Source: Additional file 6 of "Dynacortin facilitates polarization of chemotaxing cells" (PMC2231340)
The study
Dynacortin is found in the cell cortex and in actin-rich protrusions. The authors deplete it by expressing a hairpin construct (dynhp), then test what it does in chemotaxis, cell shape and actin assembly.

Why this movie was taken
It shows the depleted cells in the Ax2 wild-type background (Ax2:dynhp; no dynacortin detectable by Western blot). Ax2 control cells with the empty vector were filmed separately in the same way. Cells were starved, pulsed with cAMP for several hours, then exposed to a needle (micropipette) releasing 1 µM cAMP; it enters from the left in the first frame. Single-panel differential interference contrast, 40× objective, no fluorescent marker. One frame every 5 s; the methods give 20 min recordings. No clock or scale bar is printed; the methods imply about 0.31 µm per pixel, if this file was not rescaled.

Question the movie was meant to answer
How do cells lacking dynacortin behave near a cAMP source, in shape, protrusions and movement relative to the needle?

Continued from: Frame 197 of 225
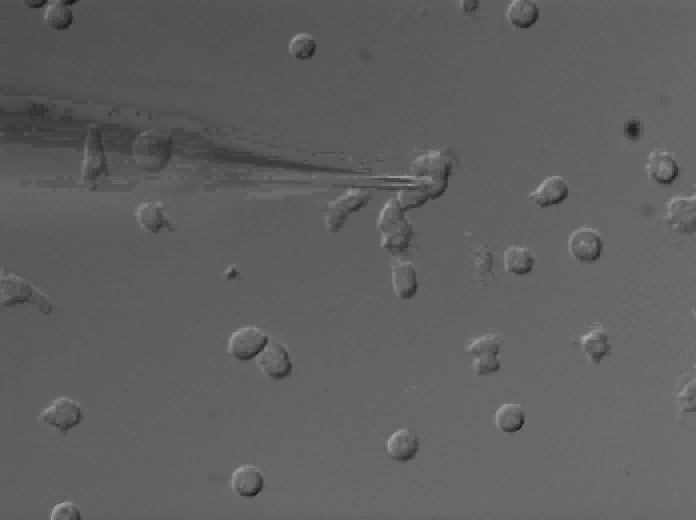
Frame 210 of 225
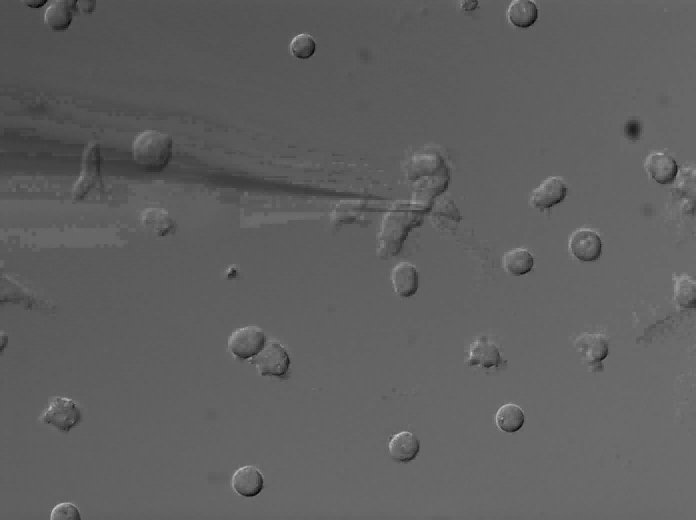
Dynacortin-depleted cells keep collecting at the cAMP source: the cell coming from lower right crawls up to the cluster, covering roughly 20 µm if the scale holds. It stops just short of the tip, and the needle then drops onto its edge, so the last part of their contact is the source moving to the cell. Incomplete redrawing blurs its path, so I would not calculate a speed. The chain I proposed looks weaker. The cell below the tip packs against the cluster and smooths its ragged base, while the stationary cell beneath it rounds up instead of following, so gathering at a shared source explains this better than streaming. The follower stalls behind the tip.

The late needle drop, about 12 µm, leaves the uppermost cell behind, so adhesion to the substrate or neighbours probably anchors it now.

Farther away, competing fronts persist. The cell under the far shaft draws in its narrow rear by about 5 µm while its leading end forks away from the tip. At lower right, the waisted cell becomes a knobby mass without travelling, so its two lobes were not a lasting division.

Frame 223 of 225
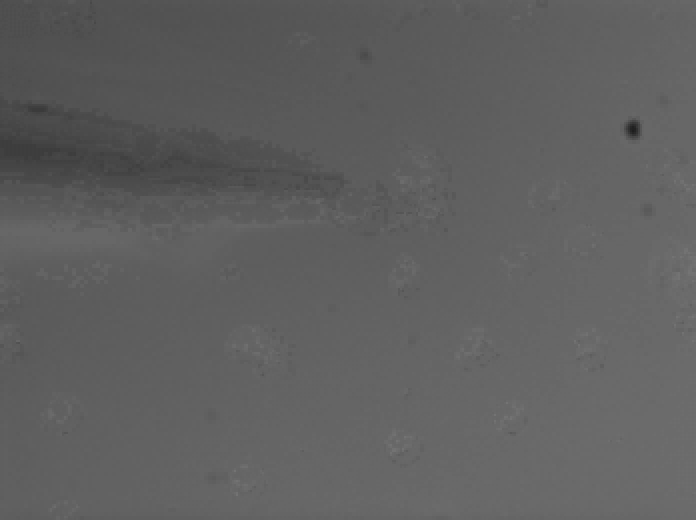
The depleted cells finish gathering at the source, then the needle pulls some of them away. First, the elongated cell below the tip draws its lower end up by about 6 µm if the scale holds and packs against the tip. The needle has dropped onto this cell and then lifts again, so it may have been rolled or dragged into place, and this is weak evidence for rear release. The stationary cell beneath it raises a small point toward the cluster without travelling, so its protrusion is still not coupled to movement.

When the needle shifts back, this packed cell and the follower move about 12–14 µm with it in a single 5 s step. That is far too fast for crawling, so they are probably stuck to the needle. The other clustered cells stay, held by the substrate or each other, and a gap opens between the groups, showing the contacts across it were weak.

The forked cell under the shaft gains no ground, and most round cells stay inert. All cells then lose contrast together in place, near and far from the needle, and pass through soft bright blobs, so this is loss of focus rather than lysis.

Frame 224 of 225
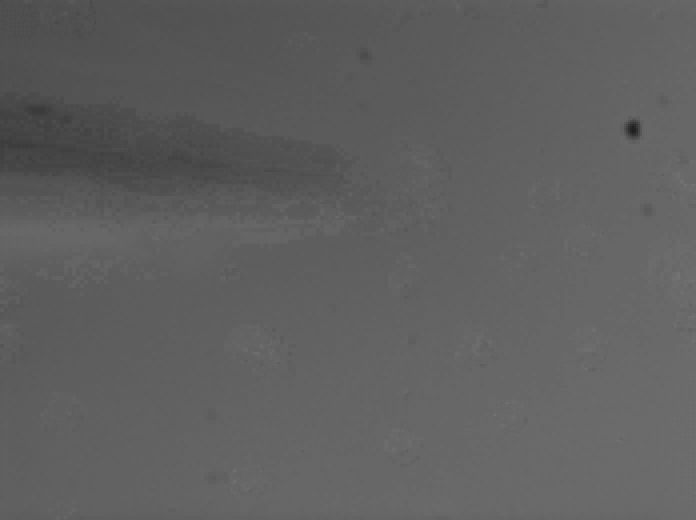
The depleted cells show no readable response in this 5 s step. Their faint outlines, probably partly left over from earlier frames, stay where they were, both around the tip and far from it, and lose contrast together, while the needle also becomes broader and softer. Loss of focus best explains this, because lysis or a shared cAMP response would not blur the glass as well. The needle may also be lifting, but that alone would not make distant cells fade.

Protrusions, rear release and cell contacts can no longer be judged, and the faint remnants beside the tip do not show whether its cluster is holding together or being pulled apart. The useful evidence therefore ends earlier: without dynacortin, some cells reached the source, while others steered poorly or stayed inert.

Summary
In wild-type *Dictyostelium*, cAMP receptors bias actin assembly toward the source while myosin II contracts the rear. Here, dynacortin-depleted cells begin without a shared orientation, many round or ragged. By 140 s a few elongate and crawl, and by 290 s one slender cell lies just behind the tip. From about 290 to 480 s fronts compete: one lower-left cell selects an arm by 340 s, then is forked again by 445 s. Repeated needle shifts alter the gradient meanwhile and carry the cell at the tip, and the film probably skips some tens of seconds near 345 s, so later times are minimum values.

From about 480 to 585 s, a cell from above crawls to the tip and then spreads there, at roughly 11 µm/min if the scale holds. The lower-left cell and a follower travel as a pair by 700 s, then turn needle-ward and reach the source region by 840 s. A lower-right cell joins by 1045 s, helped by the needle dropping to it, and a small cluster forms. Others wander off-aim, reshape without travelling, or stay round throughout. At about 1090 s the needle drags two cells; the image then loses focus, so later behaviour cannot be read.

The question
The movie answers partly. Cells lacking detectable dynacortin can polarise, crawl and reach cAMP (frames 97–125 and 141–210), so dynacortin is not essential for these steps. Aim and shape are uneven, however: fronts split and are replaced (frames 59–97), cells below the tip align with little travel (frames 29–141), others migrate off-axis (frames 86–197), and most round cells barely respond. The Ax2 control film looks different: nearly all its cells are long rods that turn toward the needle and join head to tail in streams, and none stays smooth and round. Rough outlines were more than twice as long as wide in about 58% of control cases against 7% here, although touching control cells inflate that. The best depleted crawlers are not slow: two control cells near their needle made about 6 µm/min, and published AX2 cells about 10 µm/min [PMC1325028]. Depletion therefore appears to weaken stable polarity, shared aim and streaming more than the ability to crawl. A second depleted strain also shows many round and ragged cells. These are single films with different cell densities and needle positions, so counts and tracks across repeats, and rescue, are still needed. Needle shifts, the time gap, incomplete redrawing and the unprinted scale limit speeds; frames 223–224 add no evidence about chemotaxis.

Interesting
1. Smooth round cells remain nearly inert beside crawling neighbours; at least six move less than about 1–2 µm in the whole film, and the control film has none. They may be less developed, poorly attached or more strongly depleted. The split is clear (high confidence), its cause unknown. Single-cell dynacortin staining, a cAR1 or developmental reporter, and adhesion imaging in depleted, control and rescued cells would separate these.

2. Two cells below the tip repeatedly point toward the source yet creep at only about 0.5–1.5 µm/min for over 10 min. The upper one later packs against the tip, partly under the moving needle. Direction sensing may be poorly coupled to traction or rear release (moderate confidence in the pattern, low in the mechanism). Traction force microscopy with Ras-activity and myosin II reporters, with a fixed needle, would test this.

3. The follower keeps its heading when contact with the leader breaks. Relayed cAMP could guide it, but the needle's gradient could equally (low confidence). Mixing labelled cells with adenylyl cyclase A-null leaders, or placing pairs without a needle, would distinguish them.

